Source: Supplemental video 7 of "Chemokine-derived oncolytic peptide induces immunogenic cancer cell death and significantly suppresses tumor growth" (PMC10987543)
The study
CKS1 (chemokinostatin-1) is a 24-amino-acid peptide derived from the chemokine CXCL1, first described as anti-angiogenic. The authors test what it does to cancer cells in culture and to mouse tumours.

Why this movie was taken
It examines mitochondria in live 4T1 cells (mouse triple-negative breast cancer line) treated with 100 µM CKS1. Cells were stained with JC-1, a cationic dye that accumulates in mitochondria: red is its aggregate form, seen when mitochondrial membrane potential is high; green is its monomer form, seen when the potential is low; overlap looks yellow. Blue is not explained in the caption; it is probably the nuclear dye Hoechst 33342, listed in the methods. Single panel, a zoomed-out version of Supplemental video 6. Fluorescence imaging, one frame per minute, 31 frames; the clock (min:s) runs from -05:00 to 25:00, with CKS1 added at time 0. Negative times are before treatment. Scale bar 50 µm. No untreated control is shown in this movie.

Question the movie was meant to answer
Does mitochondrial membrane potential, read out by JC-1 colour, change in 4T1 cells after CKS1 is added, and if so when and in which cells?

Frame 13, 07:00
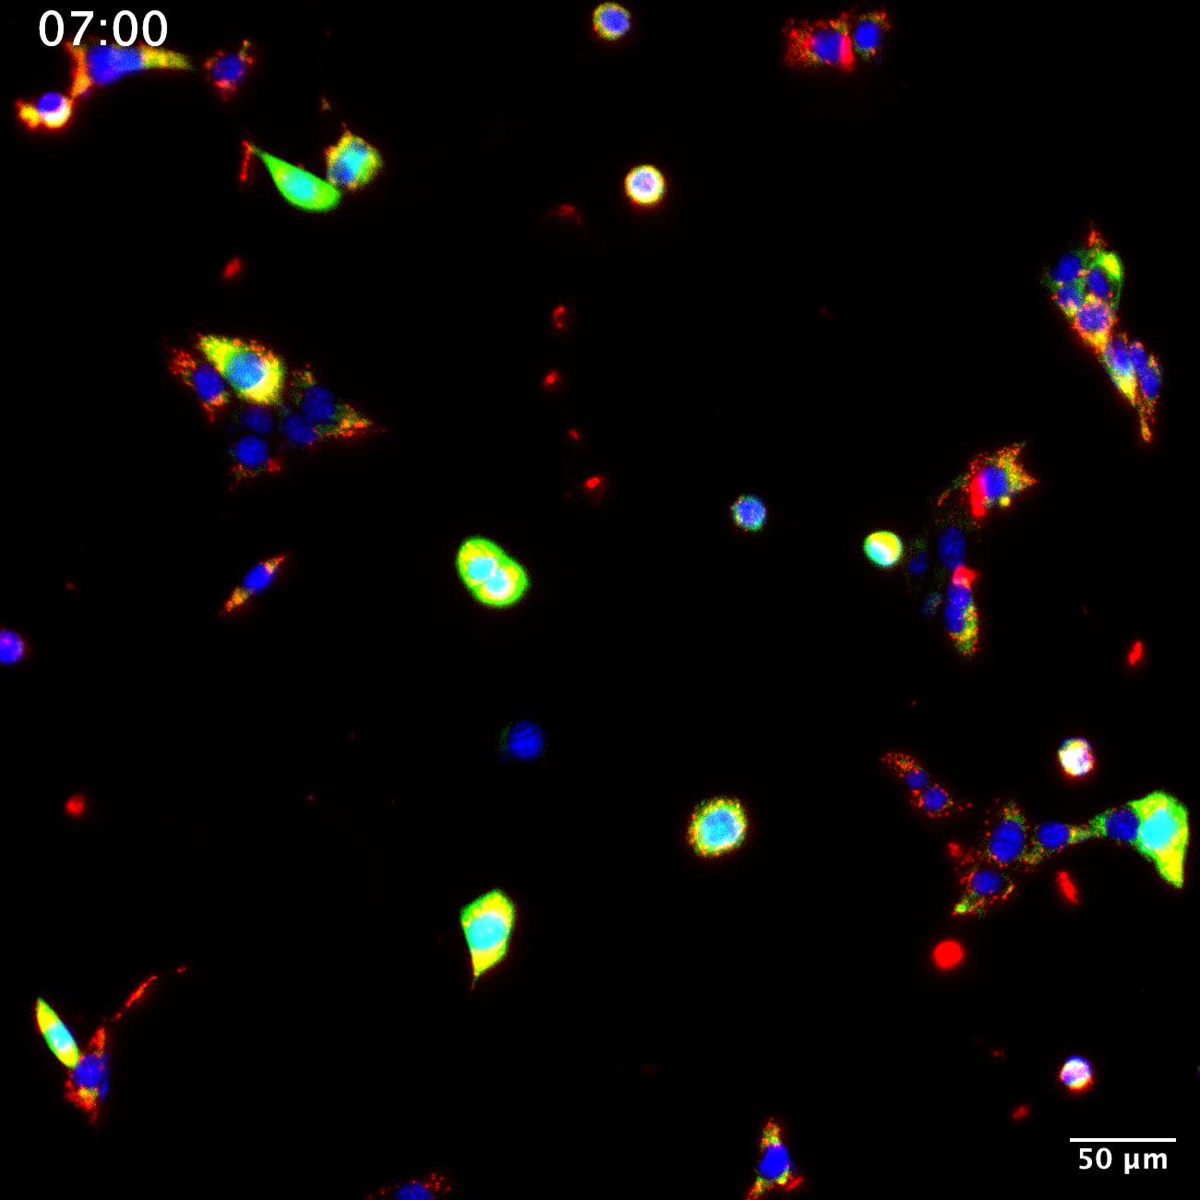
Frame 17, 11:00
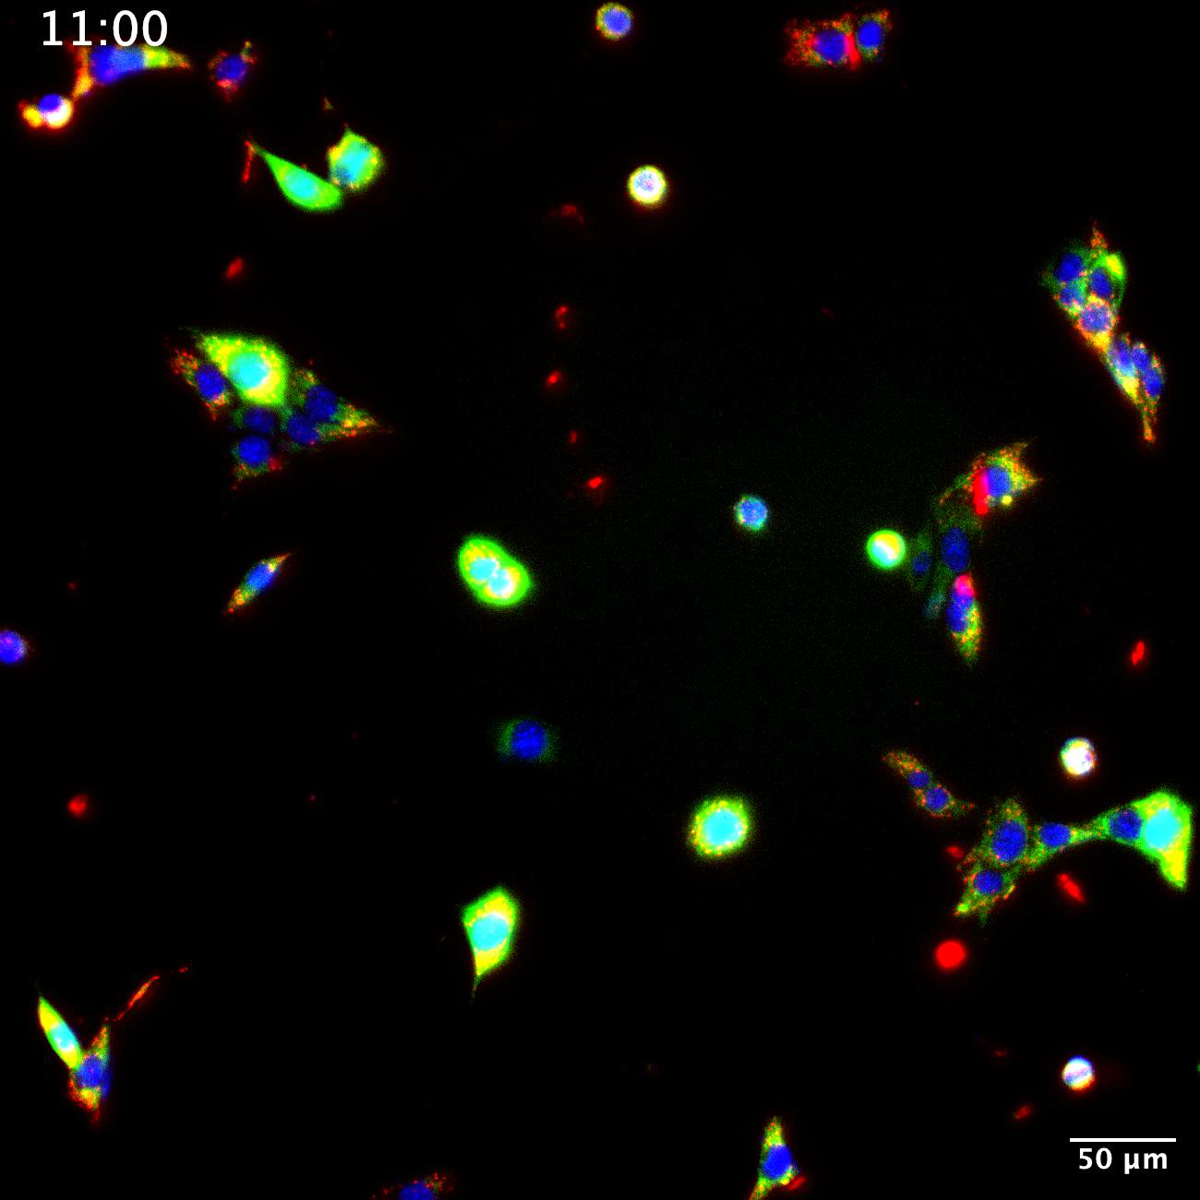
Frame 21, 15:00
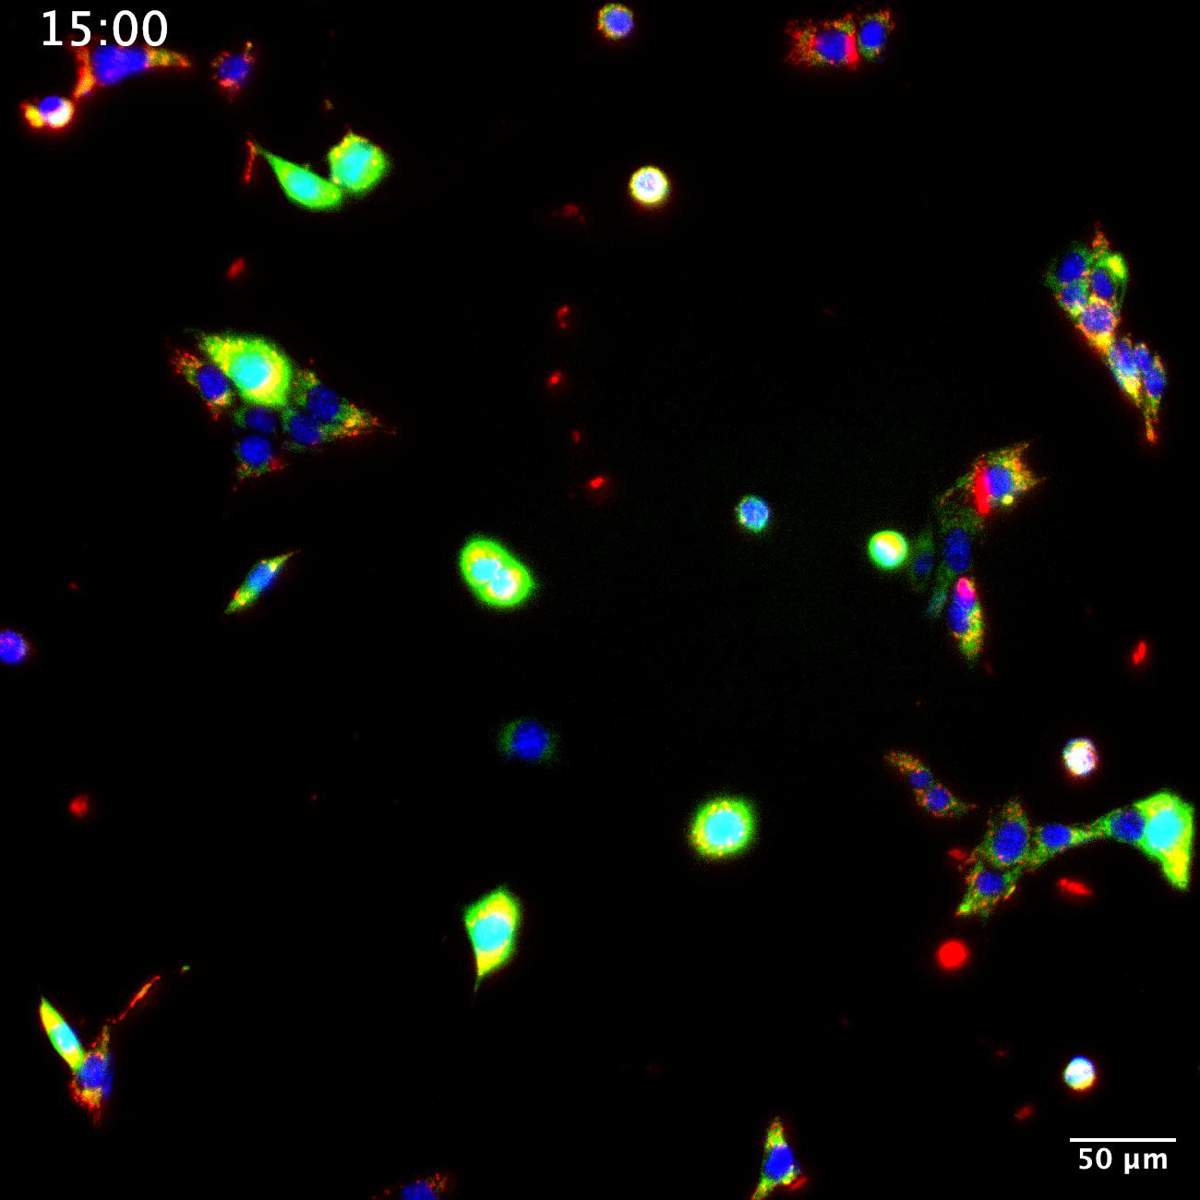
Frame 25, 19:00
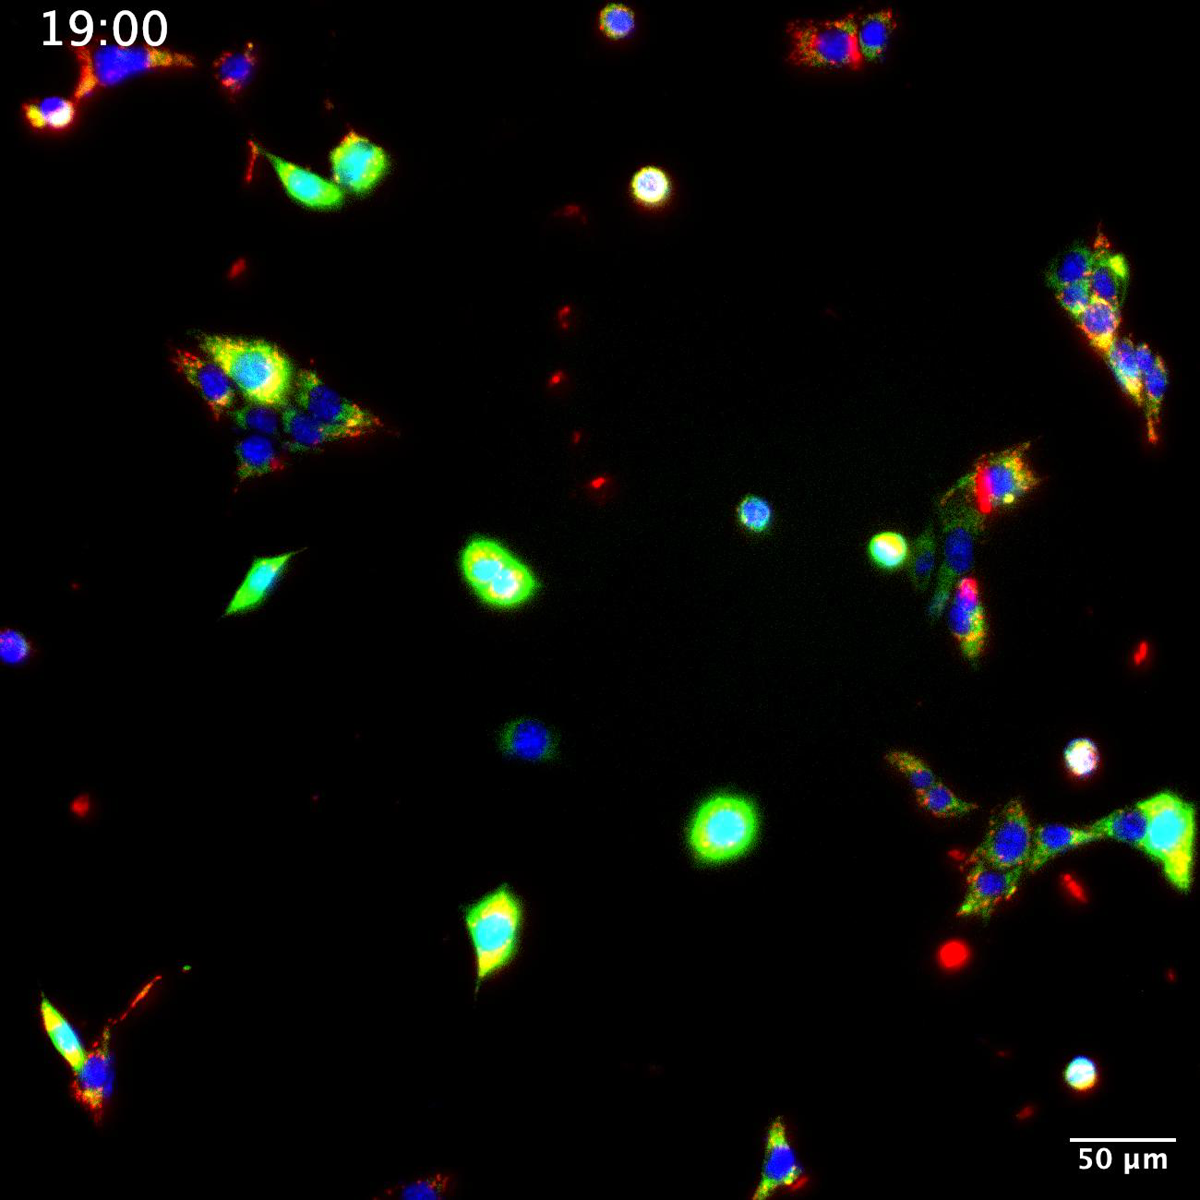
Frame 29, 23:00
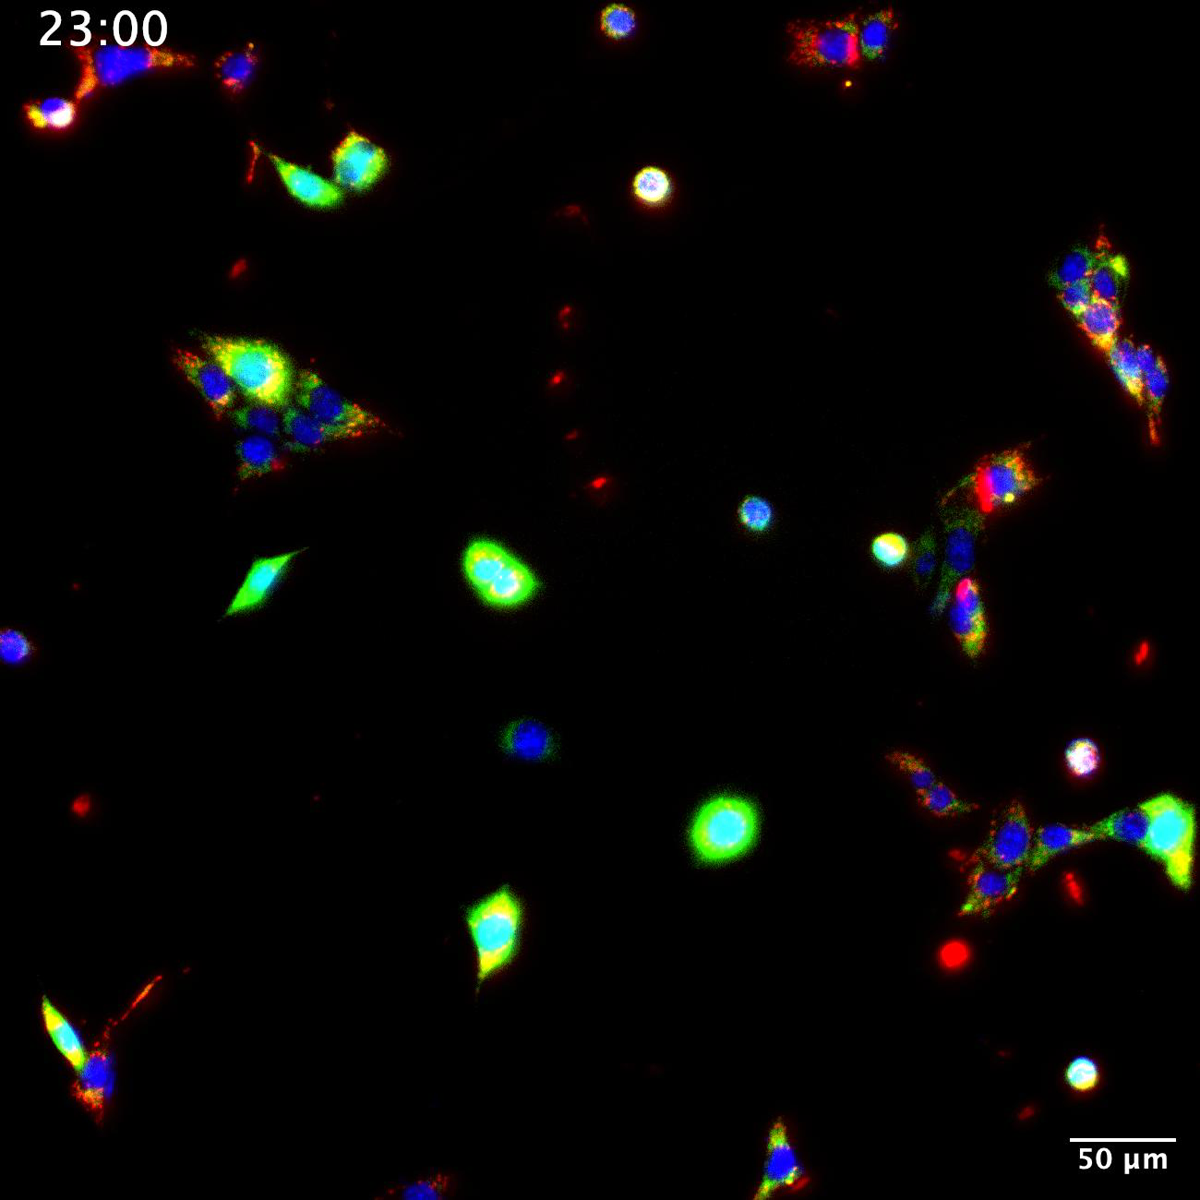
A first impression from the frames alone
Aggregate loss proceeds from the tips toward the nucleus, then ends in abrupt whole-cell collapse. Seen in frames: aggregate thins at the outer tips from about 11:00, remains beside the nucleus at 15:00 to 16:00, and is nearly gone by 18:00 to 19:00 as monomer fills the cell and covers the nucleus. Baseline aggregate was steady. Inference: a wave of failure may run inward, peripheral mitochondria may be weaker, or the thicker centre may keep aggregates visible longer. The slow-then-fast course would fit a threshold such as permeability transition, but JC-1 does not identify it.

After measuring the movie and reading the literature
Dying cell's mitochondria fade unevenly, then fail together
In one of 29 measured cancer cells treated with the peptide CKS1, the red mitochondrial dye signal first faded in patches and then collapsed across the whole cell within about three to four minutes, without a consistent wave from the tips to the nucleus.

No vehicle movie, membrane-integrity signal or faster imaging exists for this cell, so cause and mechanism are untested.

The spindle cell does lose its JC-1 aggregate slowly and then suddenly. Red falls to 76% of baseline by 5 minutes and 48% by 15, then to 13% by 20, while green monomer fills the cytoplasm and covers the nucleus. It is unusual: among 29 cells measured, it is the only one with a clear late collapse whichever way bleed-through is handled. The round cell of video 6 has a smaller one with correction; other fast drops come in the first minutes. I therefore claim it only for this cell.

The claimed direction fails. In a nucleus-centred kymograph normalised to each position's baseline, the lower-left arm loses its tip first: at 15 minutes 0.34, 0.39, 0.56 and 0.74 from the tip inward. But the segment closest to the nucleus stands at only 0.41. In the upper-right arm the low point is in the middle. What survives is a bright clump midway along one arm and a patch beside the nucleus on the other side. The collapse itself reaches its midpoint between 15.4 and 16.8 minutes everywhere, close to the one-minute sampling limit. The outer third leads the others by 0.5 to 0.8 minutes, a hint in favour of the wave but below that limit.

The round cell goes the other way if anything (near 16.8, far 18.0 minutes), and one side fails long before the other. Across 29 cells the outer third was somewhat dimmer than the inner third. That is significant at all three times without bleed correction and only at 5 minutes with it. In wide-field haze and without vehicle I cannot turn this into a direction of failure.

Two cautions. A nucleus-free red object lost about 25% over the movie, so the slow phase may include bleaching. And the green channel is rescaled: the round cell's mean green is flat across time 0 in video 6 but more than doubles in video 7.

The best reading is clump-by-clump loss followed by near-synchronous collapse in one cell. The timing matches population calcein loss in Fig. 3D, which suggests plasma-membrane failure without showing it. Permeability transition cannot be tested here. Fig. 4 already reports the red-to-green switch and its late jump. The nearest work I opened, on waves of mitochondrial permeabilisation in apoptotic HeLa cells, leaves only the subcellular sequence after CKS1 as new.

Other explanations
1. True inward wave from tips (about 10%). For: lower arm 15.4 to 16.8 min over about 10 µm, about 0.1 µm/s; outer third leads slightly. Against: innermost bin fades early, upper arm has no steady order, the round cell goes outward if anything, 1/min sampling.
2. Thickness and visibility alone (about 10%). For: uniform dimming predicts most of the edge position. Against: normalised levels differ 0.34 to 0.74 between positions, which thickness alone does not give.
3. Mitochondria moved or condensed (about 15%). For: lower-arm red rounds up by 13-16 min. Against: total red also falls; granules cannot be tracked.
4. Permeability transition: untestable here, no inhibitor or pore readout. Slow-then-fast is not specific.
5. Bleaching, illumination damage, display: bleaching may contribute to the slow phase (25% in a nucleus-free object; that object is not a living mitochondrion, so only a rough control); green steps are display-related. Neither explains the 15-18 min red collapse in one cell. Illumination damage remains open.

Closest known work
Nearest: PMC2831829 (opened, passages): waves of mitochondrial permeabilisation crossing HeLa cells in apoptosis, modelled at 0.1 µm/s. Same: spatial spread within one cell. Differs: cytochrome c release, not JC-1 after a lytic peptide.
PMC10987543 (source, opened): same movie; no subcellular order.
PMC4741498 (opened, passages): LTX-315 ruptures melanoma cells and lowers a mitochondrial potential stain at 60 min; no spatial time course seen.
PMC4694939 (opened, passages): LTX-315 dissipates potential at 6-24 h; cyclosporine A did not prevent killing (unpublished remark).
PMC4352766 (opened, passages): only some mitochondria may permeabilise; different trigger.
PMC5574314 (opened, passages): ratiometric JC-1 in astrocytes; cites subcellular heterogeneity.
Left as new: only the within-cell sequence after CKS1 in one cell, not a new phenomenon.

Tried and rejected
General tip-to-nucleus wave: rejected. Two-phase course as the rule for treated cells: rejected, 1/29. Thickness alone: rejected as full explanation. Stage drift of about 14 px: corrected, conclusion unchanged. Population trend: outer third dimmer in 23/29 at 5 min (p 0.011), 19/29 at 10 (p 0.08), 21/29 at 15 (p 0.09) with bleed correction; without it 24/29, 22/29, 21/29, all p below 0.03. This goes partly against my reading, but is 7-14% in wide-field haze with no vehicle. Video 6 to 7 registration chose a zoom at the edge of the range searched (1.9; scale bars suggest 2.17), so the pixel transfer values in a check are approximate; the mean green jump does not depend on it. Eight searches (35 include one on JC-1 artefacts) found no inward wave after a lytic peptide; limited search.

